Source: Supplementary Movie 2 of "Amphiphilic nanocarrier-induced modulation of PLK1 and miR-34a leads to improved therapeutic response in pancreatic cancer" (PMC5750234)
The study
The authors built a cationic, amphiphilic polyglutamate amine carrier that complexes with small RNAs. They use it to deliver a mimic of the microRNA miR-34a together with an siRNA against the mitotic kinase PLK1, and test the effects on pancreatic cancer cells in culture and in mice.

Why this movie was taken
It is a wound healing (migration) assay on the human pancreatic cancer line MiaPaCa2. Confluent cells in a 96-well plate were given treatment for 20 h, a strip was scraped with a pin tool, dislodged cells were washed off and treatment was re-added. Left panel: untreated. Right panel: carrier with miR-34a (100 nM) plus PLK1-siRNA (50 nM), labelled PGAamine_miR-34a + PLK1-siRNA. Label-free phase contrast, IncuCyte, 10x objective; no fluorescent marker. The printed clock runs from day 0, 0:00 to day 2, 1:30. A scale bar is printed but hard to read.

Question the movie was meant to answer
How do the cells and the cell-free strip change over about two days in each condition, and do the two conditions differ?

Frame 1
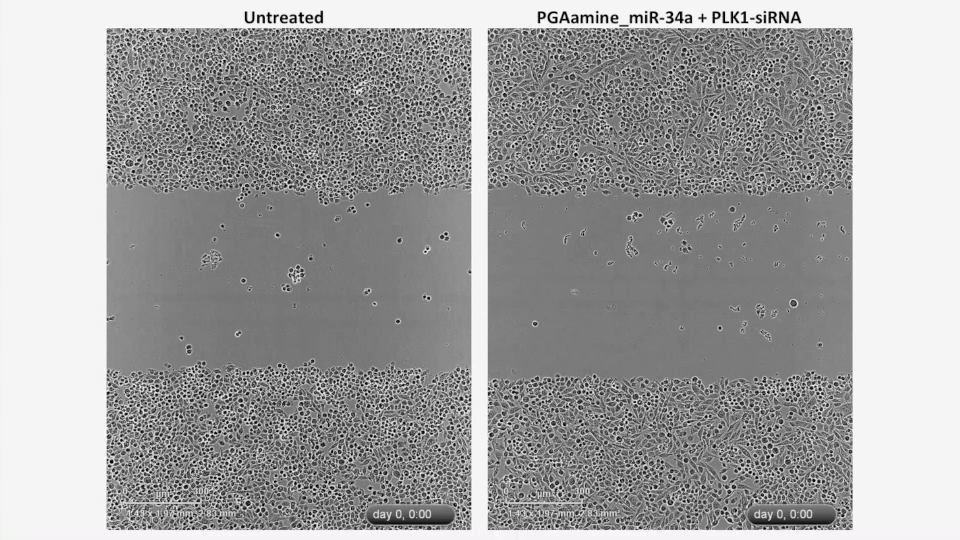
MiaPaCa2 cells are human pancreatic carcinoma cells with mutant KRAS and p53. They grow as a loosely cohesive mix of spread spindle cells and rounded, weakly attached ones, so a round cell here is not necessarily mitotic or dying. Scraping removes neighbours from one side of the edge cells. In cultures like this, those cells then normally extend protrusions, grip the bare substrate and crawl in, while division behind them supplies more cells. Closure therefore reports migration, proliferation and survival together.

The treatment targets several of these processes. miR-34a is known to repress growth, survival and motility genes such as MET, CD44, CDK6 and BCL2, and loss of PLK1 disrupts spindle assembly and stalls cells in mitosis.

At time zero, both populations border cell-free strips of similar width, with abrupt margins and no advancing front yet. Scattered single cells, clumps and fragments remain in both strips; any viable ones could reattach and seed the gap. The populations already differ after 20 h of treatment: untreated cells are densely packed and mostly small and round, whereas treated sheets contain more elongated cells and appear less crowded. That probably reflects fewer divisions or altered adhesion, but uneven seeding could also explain it.

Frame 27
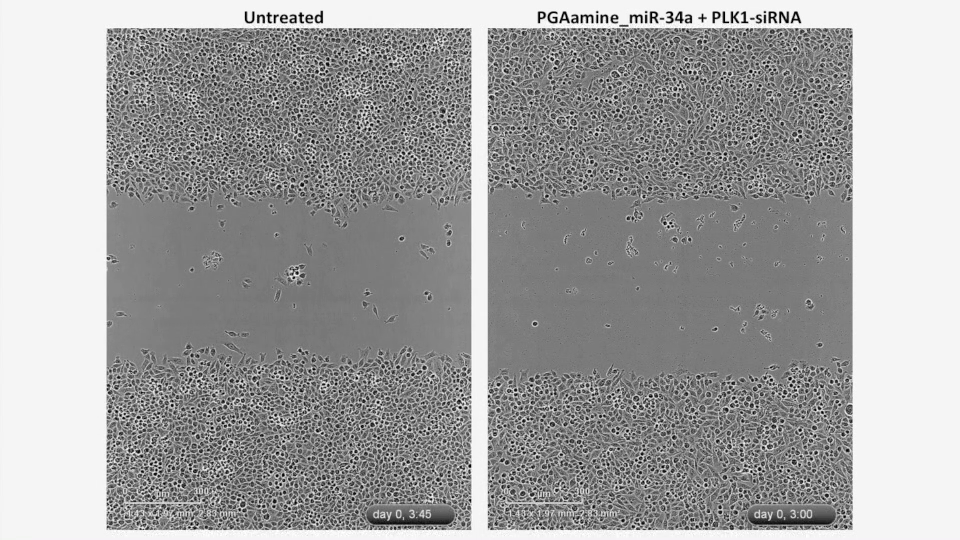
Untreated edge cells have switched from sitting in a crowd to crawling. Over the first hour or two they flatten, and by 3:45 many point tapered protrusions into the strip, with both margins ragged and the strip about 100 µm narrower. Small bare patches inside the untreated sheet also fill as cells respread, so some of the initial rounding probably came from scraping and washing. This is too fast for division to contribute much. More likely, free space lets Rac- and actin-driven protrusions form and grip through new integrin adhesions.

Several stranded untreated cells reattach and elongate, some beside the central clump, which confirms they are viable and motile.

Treated edge cells respond more weakly: fewer protrude, and their strip narrows about half as much by the treated clock's 3:00. Reduced motility or adhesion after miR-34a is plausible. Much of their stranded material is fragmentary and inert, but not all: a conspicuously large isolated round cell becomes lobed at 1:30 and lies as two bodies by 3:00. This looks like a division with vigorous blebbing, so some treated cells can still enter and leave mitosis, although contact with a neighbour cannot be excluded.

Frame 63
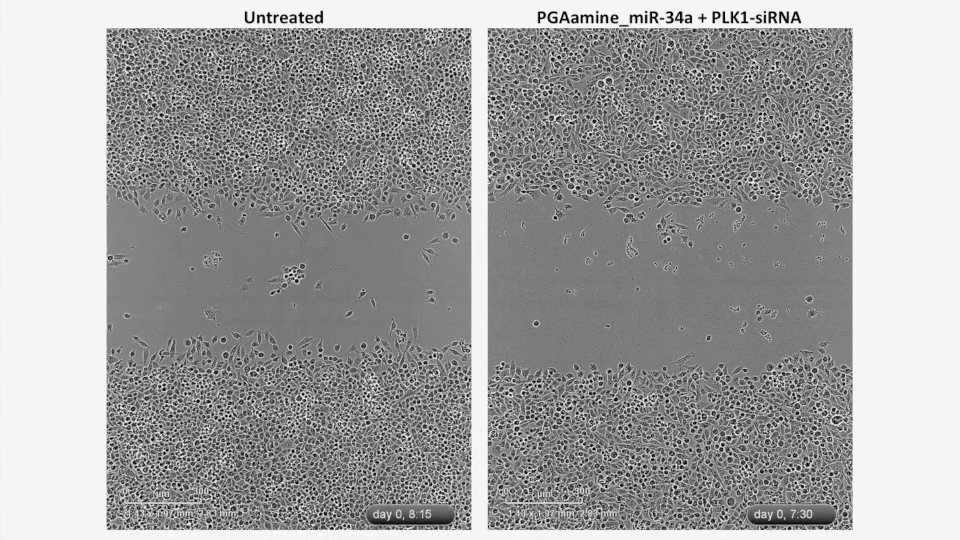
Untreated cells have turned early protrusion into sustained invasion, mostly as individuals. Over these 4.5 h the strip narrows by roughly another 90 µm, and front cells separate from their neighbours, with spindle cells pointing into the strip ahead of a loosened border. One flat cell leaves the lower border and is already out alone with several processes at 6:00. That suits weakly cohesive MiaPaCa2 cells, in which probable repeated cycles of actin protrusion, adhesion and rear contraction pull single cells forward while crowding behind favours outward movement. Some rounding is mitotic: a stranded spindle below the central clump rounds up at 6:00, turns lobed and blebbing at 6:45 and lies as two bodies by 8:15, a probable division inside the strip.

Treated cells are slowed, not immobilised: edge cells elongate and their strip narrows about two-thirds as far as the untreated one. Cells in the clump near one margin spread, so my earlier suggestion of dead debris does not cover all that material, although many fragments stay inert. The treated panel simply shows each scan slightly later than the untreated one, so comparisons need matching clock times. Some large round cells stand out in the treated sheet; mitotic arrest from PLK1 loss is possible, but phase contrast cannot establish it.

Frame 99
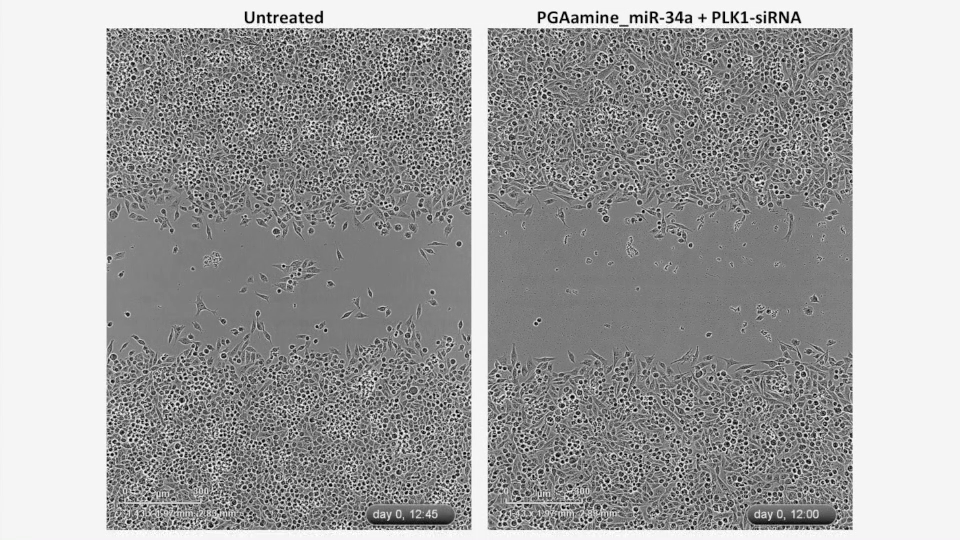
Untreated cells now colonise the strip from within as well as from its borders. The central clump, still mostly rounded at 8:15, loosens progressively as its cells flatten, elongate and move outward. Their grip on the substrate is probably overtaking their weak cell-cell attachments. Nearby, the flat cell that left the lower border earlier, star-shaped at 8:15, throws out and withdraws long processes while staying well ahead of the border, whereas the granular cluster remains inert and is probably dead. At both margins, spindle cells push farther out singly or in short chains, but the dense front behind them slows, with the strip narrowing by only about 40 µm.

Treated cells are catching up in behaviour and, for now, in speed: more edge cells elongate into the strip, especially along the lower margin, and their strip narrows by about 60 µm, at least as fast as the untreated one, though it remains wider. The treatment therefore leaves the crawling machinery working. Most of their stranded fragments stay put and seed little growth. An isolated treated cell, round since the start, becomes a touching pair at 10:30, probably by division, which would fit incomplete PLK1 knockdown.

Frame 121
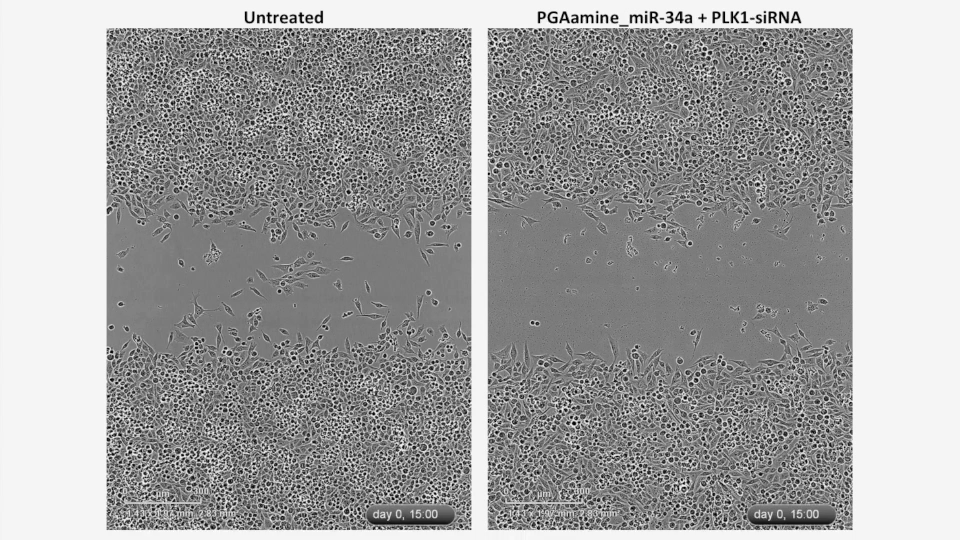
Untreated cells keep turning loose aggregates into crawling populations. The central clump opens into a looser group of spindle cells, several lying roughly parallel, while single cells leave its edges. The branched cell retracts and re-extends its arms, then sends a long thin process toward a nearby cell, probably actin-driven probing before it commits to a direction. Another spindle cell crawls onto the granular cluster, which itself shows no clear spreading. Scouts near the lower border now narrow the distance to the islands more than the dense front does. One cell there is round at 14:15 and a lobed, blebbing string at 15:00, probably a division ahead of the front.

Treated cells still advance little, though the clump by the upper margin flattens into elongated cells and some lower-edge cells point into the strip, so adhesion and polarity persist. The isolated pair stays round and together; healthy daughters usually respread within an hour or two, so if it was a division, its products attach poorly.

At a matched 15:00 the treated strip is about 515 µm wide and the untreated one about 410 µm, so the slower treated invasion holds.

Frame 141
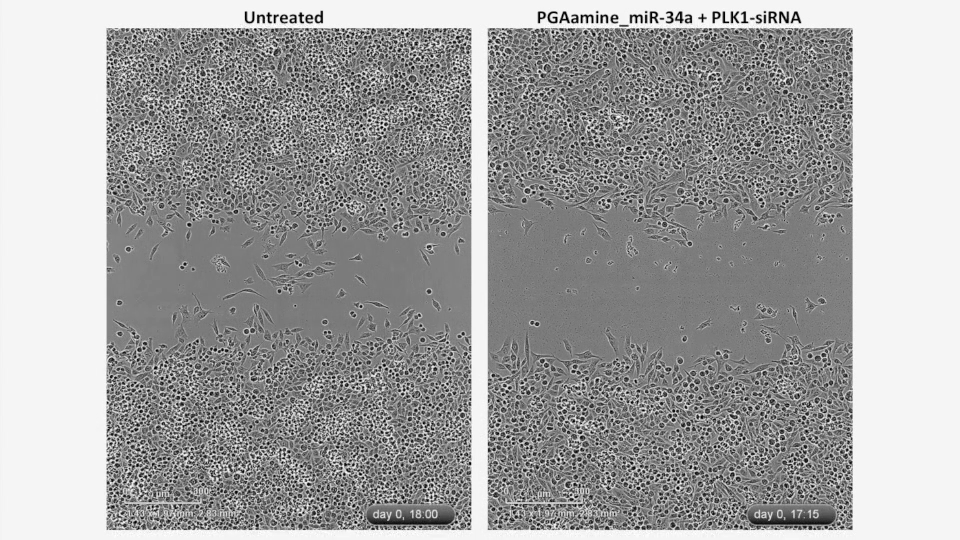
Untreated cells now consolidate the ground their scouts opened. Cells behind the first crawlers fill spaces between them, so both populated borders shift inward by about a cell diameter or two, still ragged and mostly made of individual cells. In the gap, the central group stays loosely aligned but a few members round up among spread neighbours, from mitosis or brief loss of grip. Two spindle cells meet end to end, then a long curved body lies in their place. The branched cell withdraws one long process and extends another in a different direction, which supports probing rather than commitment. Near the lower border, the lobed cell of 15:00 becomes a touching pair by 15:45 that stays round, while a round neighbour is lobed in turn at 16:30, forming a short string with the pair; two spreading cells lie there by 18:00. These are probably divisions with strong blebbing, so proliferation adds cells ahead of the front.

Treated cells at the lower edge lengthen into the strip as tight spindles, but few detach and the upper margin barely moves. The round pair and most fragments remain unchanged. An untreated pair also stays round here, so slow respreading need not be a treatment effect. Polarisation persists while net invasion stays slower, so traction, adhesion or cell supply may be limiting. The treated clock shows 17:15, too small an offset to explain the difference.

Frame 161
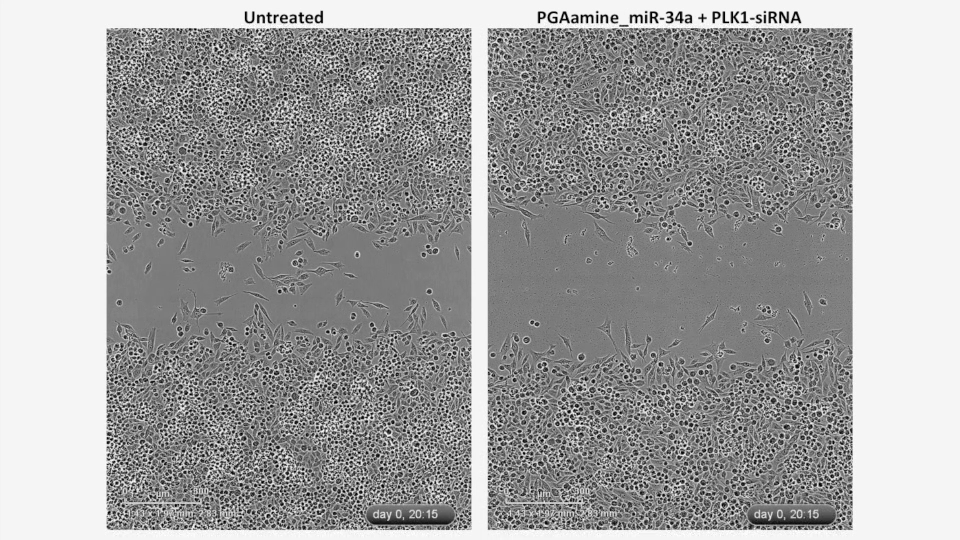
Untreated cells are now bridging the gap from both sides. Spindle cells leaving the upper border come within a few cell lengths of the central group, whose own members drift and elongate, so the colonised island shortens the distance the fronts must cover. Several bright round cells appear beside that group by 19:30 and remain clustered at 20:15; division is plausible, but brief loss of adhesion or arrival of loose cells would look the same. To one side of it, a single cell that was spread at 18:00 is round at 18:45 and a pair by 19:30, a more convincing division. The branched cell near the lower border extends long thin processes again, one more turn of a repeated search. The spindle that had crawled onto the granular cluster is replaced by a round cell at its edge, while the cluster itself persists without spreading, consistent with dead material.

Treated cells are still polarising, and a few near the lower margin become long or star-shaped and stand apart from the sheet; one is a product of the large cell that split early on, now a spindle. The fronts follow slowly, narrowing the strip by about 30 µm over the three hours the treated clock covers. The round pair has not spread. Both clocks read 20:15, so the wider treated strip, about 470 against 335 µm, is a matched-time difference. Weak follow-through behind the scouts probably reflects poor traction or reduced cell supply, which this assay cannot separate.

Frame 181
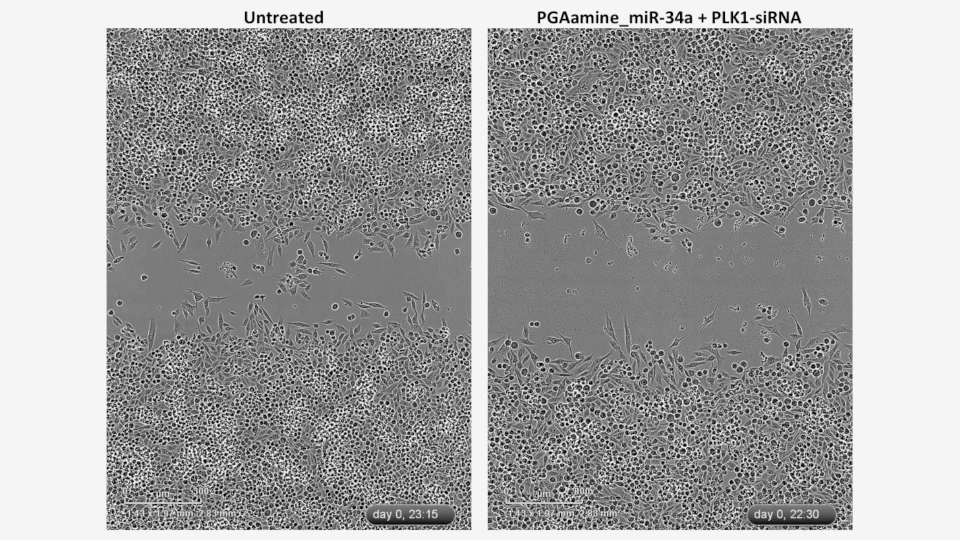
Untreated cells have nearly joined the upper front to the island. By 23:15 cells extending from the upper border reach close to the central group, while a column from the lower border pushes toward it. The group itself changes from loosely aligned spindles to a tighter, rounder cluster, so dispersal is reversible; transient cell-cell adhesion, contraction or division could each contribute. Mitosis is visible at its side: a long spindle rounds into one large cell at 22:30 and is a lobed cluster at 23:15, so proliferation now supplements crawling. The pair that formed nearby by 19:30 stays round until 22:30, and one member begins to spread at 23:15, so daughters can take hours to regain their grip even without treatment.

Treated cells keep reshaping with almost no net invasion; their strip narrows by less than a cell diameter. Lower-edge spindles stretch and regroup. Near the upper margin, one elongated cell rounds up at 21:45 and is a touching pair at 22:30, a division with timing close to the untreated one. At least some treated cells therefore complete mitosis, so any PLK1 block is incomplete or uneven. The older round pair remains unspread, but the slow untreated pair makes that weak evidence of poor viability.

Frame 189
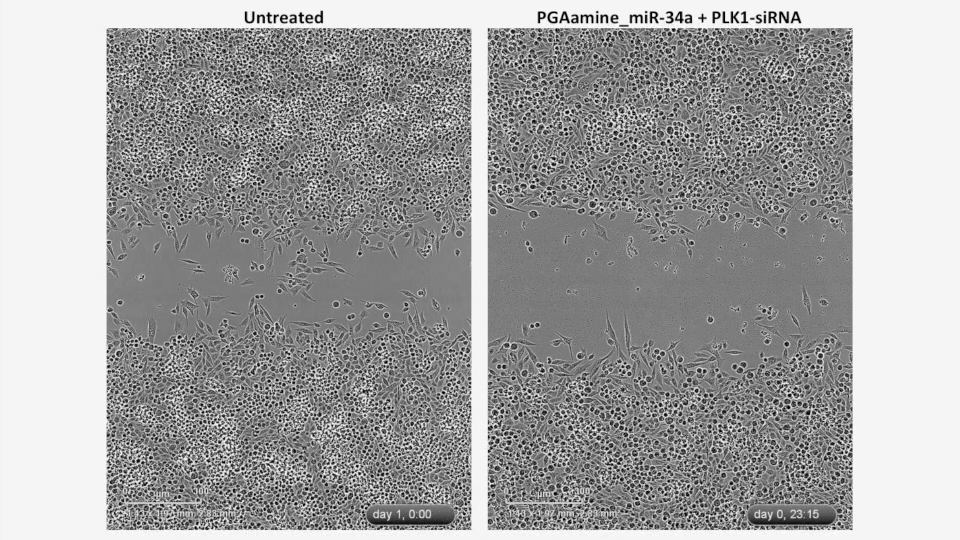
Untreated cells spend these 45 minutes reshaping within ground they already hold, with little net advance at either border. The island loosens slightly: flatter spindles lie over and around its packed core, though a few small round cells remain there, so its compaction is easing rather than over. Beside it, the lobed cluster of 23:15 gives way to flat, elongating cells, which supports a completed division with daughters that regain their grip within one scan interval. Between the upper border and the island, a single round cell is replaced by a touching pair in the same place, which suggests cytokinesis, although arrival of a neighbour is possible. Of the earlier pair beside the island, one member is spreading while the other is still round. Near the lower border, some long spindles shorten and one round cell appears among them, from retraction or entry into mitosis.

Treated cells barely invade. One scout ahead of the lower margin changes from spindle to round within this step. Mitotic rounding, possibly prolonged if PLK1 is depleted, and loss of adhesion both fit; whether it divides, respreads or stays round would help separate them. The new pair below the upper margin starts to taper, as daughters preparing to respread would.

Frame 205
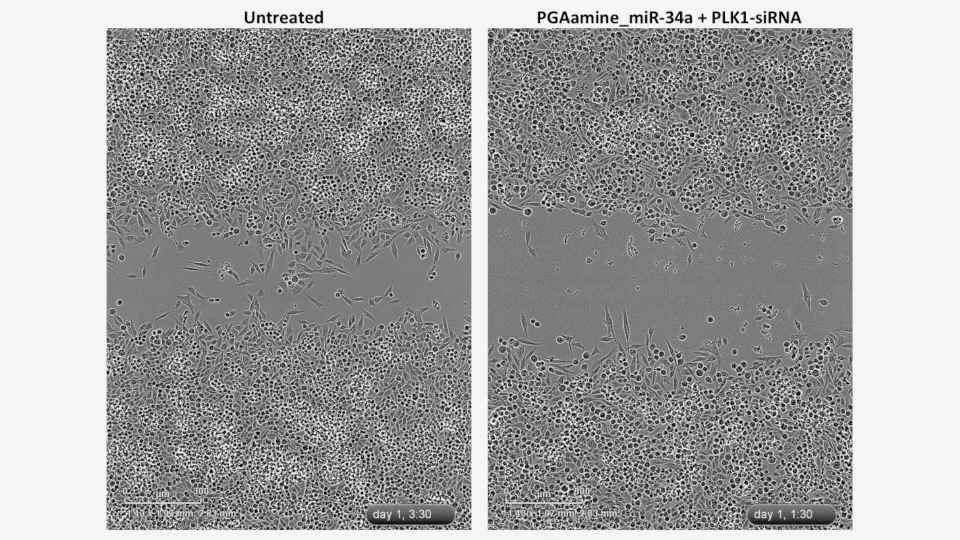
Untreated cells have now joined the upper front to the island. By 3:30, spindle cells leaving the upper border form a loose, nearly continuous bridge to it, and the lower border sends cells toward its other side, so the bare strip is breaking into pockets. Within the island, a large round cell appears by 0:45 and is still round at 3:30, longer than an ordinary mitosis usually takes. Delayed division, a multinucleate cell or poor attachment could explain it. Near the lower border, small round cells sit in pairs and clumps at 1:30, but elongated cells lie end to end there by 3:30. They probably respread, some perhaps after division, and regained traction.

Treated cells still polarise without closing the gap. The pair that formed below the upper margin elongates into two spindles by 1:30, so these treated daughters respread normally, yet both fronts barely shift. More lower-edge cells lengthen too. The scout that rounded ahead of the lower margin remains a single round cell for more than two hours, neither dividing nor respreading, so arrest versus lost adhesion is unresolved. The treated clock shows 1:30, two hours earlier, but the untreated strip was already narrower at that time.

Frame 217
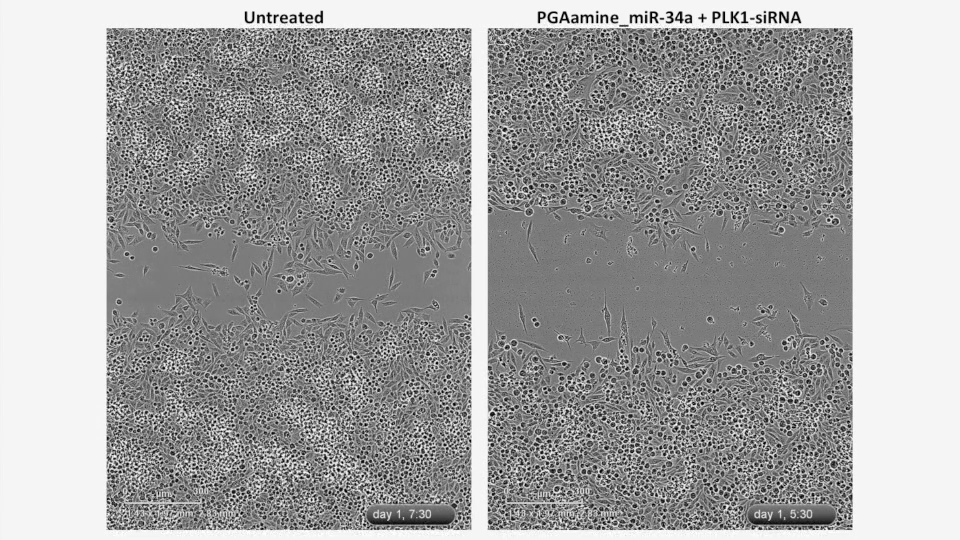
Untreated cells keep crowding into the remaining pockets, with the lower population now supplying the clearest gain. By 7:30 a narrow column from that border reaches toward the island, and nearby spindles spread into branched shapes, while the upper bridge persists and fills modestly. The island's large round cell, joined at 5:30 by a second, still appears round, so an ordinary mitosis now looks unlikely; arrest, multinucleation or poor attachment remain possible. Scans are now two hours apart, so brief divisions could be missed.

Treated cells extend more than their sheet advances. Several beyond the lower margin become strikingly long, with thin processes, and the two daughters below the upper margin stretch into long spindles, while the strip narrows by only about 25 µm in four hours. Protrusion is probably outpacing traction or rear release. Broad, flat cells stand out in the upper sheet; failed division after PLK1 loss could enlarge them, but so could spreading at lower density. The scout that rounded at 23:15 is still a single round cell six hours later, which fits mitotic arrest better than ordinary mitosis, though lost adhesion would look alike. The older round pair remains unspread. At a matched 5:30, the untreated strip is about 220 µm wide and the treated one about 415 µm.

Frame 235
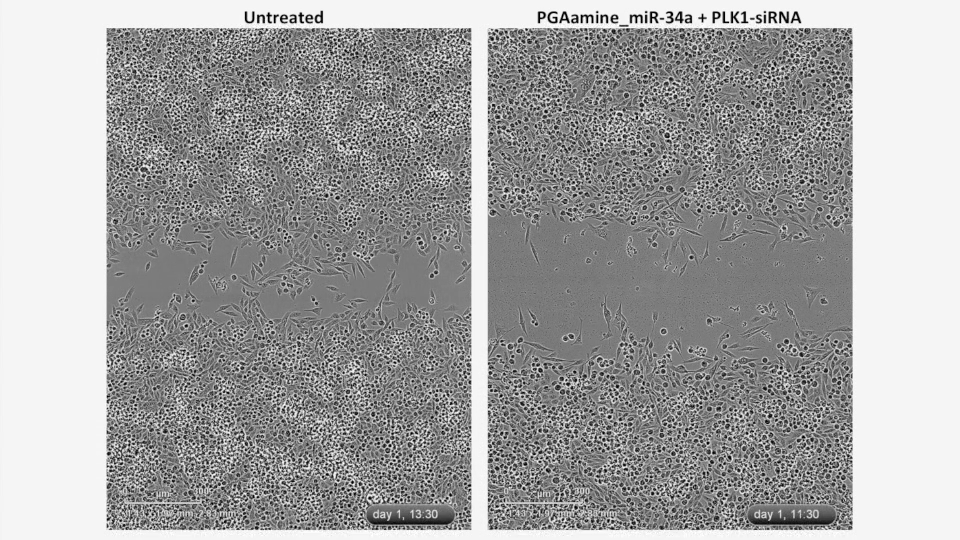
Untreated cells are now knitting the islands and fronts together rather than advancing as two edges. By 13:30 spindle cells line up nearly end to end beside the island, almost spanning the strip, and the branched cell's area near the lower border has filled with neighbours, while both dense borders gain little. The column from the lower border reaches toward the island, then thins, so these links are provisional. At 11:30 the island's large round cells give way to more, smaller round ones. Delayed division is therefore more plausible than I suggested, although regrouping could look similar. The granular cluster, now with only one spindle beneath it, still has not spread.

Treated cells lose some of their reach at the lower margin, where several very long processes shorten without pulling the sheet forward, consistent with unstable adhesion or poor traction. Below the upper margin, however, more cells spread into the strip as separate spindles, and the strip narrows by about 35 µm, so motility persists. One member of the old round pair finally tapers and is a clear spindle by 11:30, about a day after the pair formed; poor attachment was therefore slow to recover rather than permanent. The two daughter spindles near the upper margin stay elongated yet hardly move. At a matched 11:30, the treated strip is about twice as wide as the untreated one, and emptier.

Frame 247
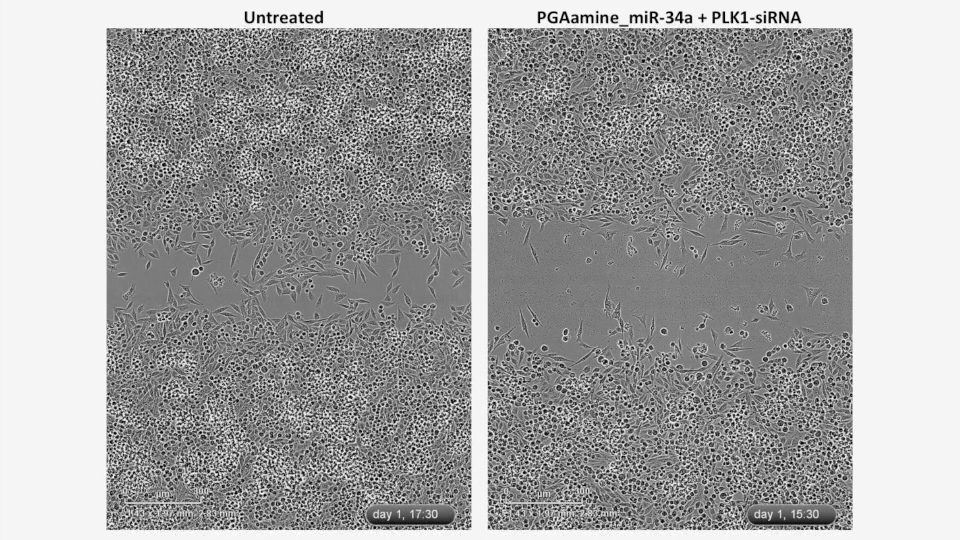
Untreated cells are replacing one provisional link with another while the island respreads. The island's small round cells give way to flat, polygonal and spindle cells by 15:30. They were therefore mostly viable cells that regained their grip, as daughters of a delayed division would, though regrouping still fits. The end-to-end chain near one side of the island breaks into separate spindles by 15:30, while cells elsewhere connect the island to the lower border and the upper bridge persists. Such links probably depend on substrate traction more than lasting cell-cell junctions. Near the inert granular cluster, a large round cell with a smaller neighbour appears where elongated cells had been. It stays round for two hours, so delayed mitosis, multinucleation or lost adhesion are possible, even without treatment.

Treated cells still hold their borders nearly still. Several spindles persist, but more round cells stand ahead of the lower margin, suggesting that some scouts lose attachment or stall in mitosis. At a matched 15:30, untreated cells bridge their gap; treated cells leave a broad, mostly empty strip.

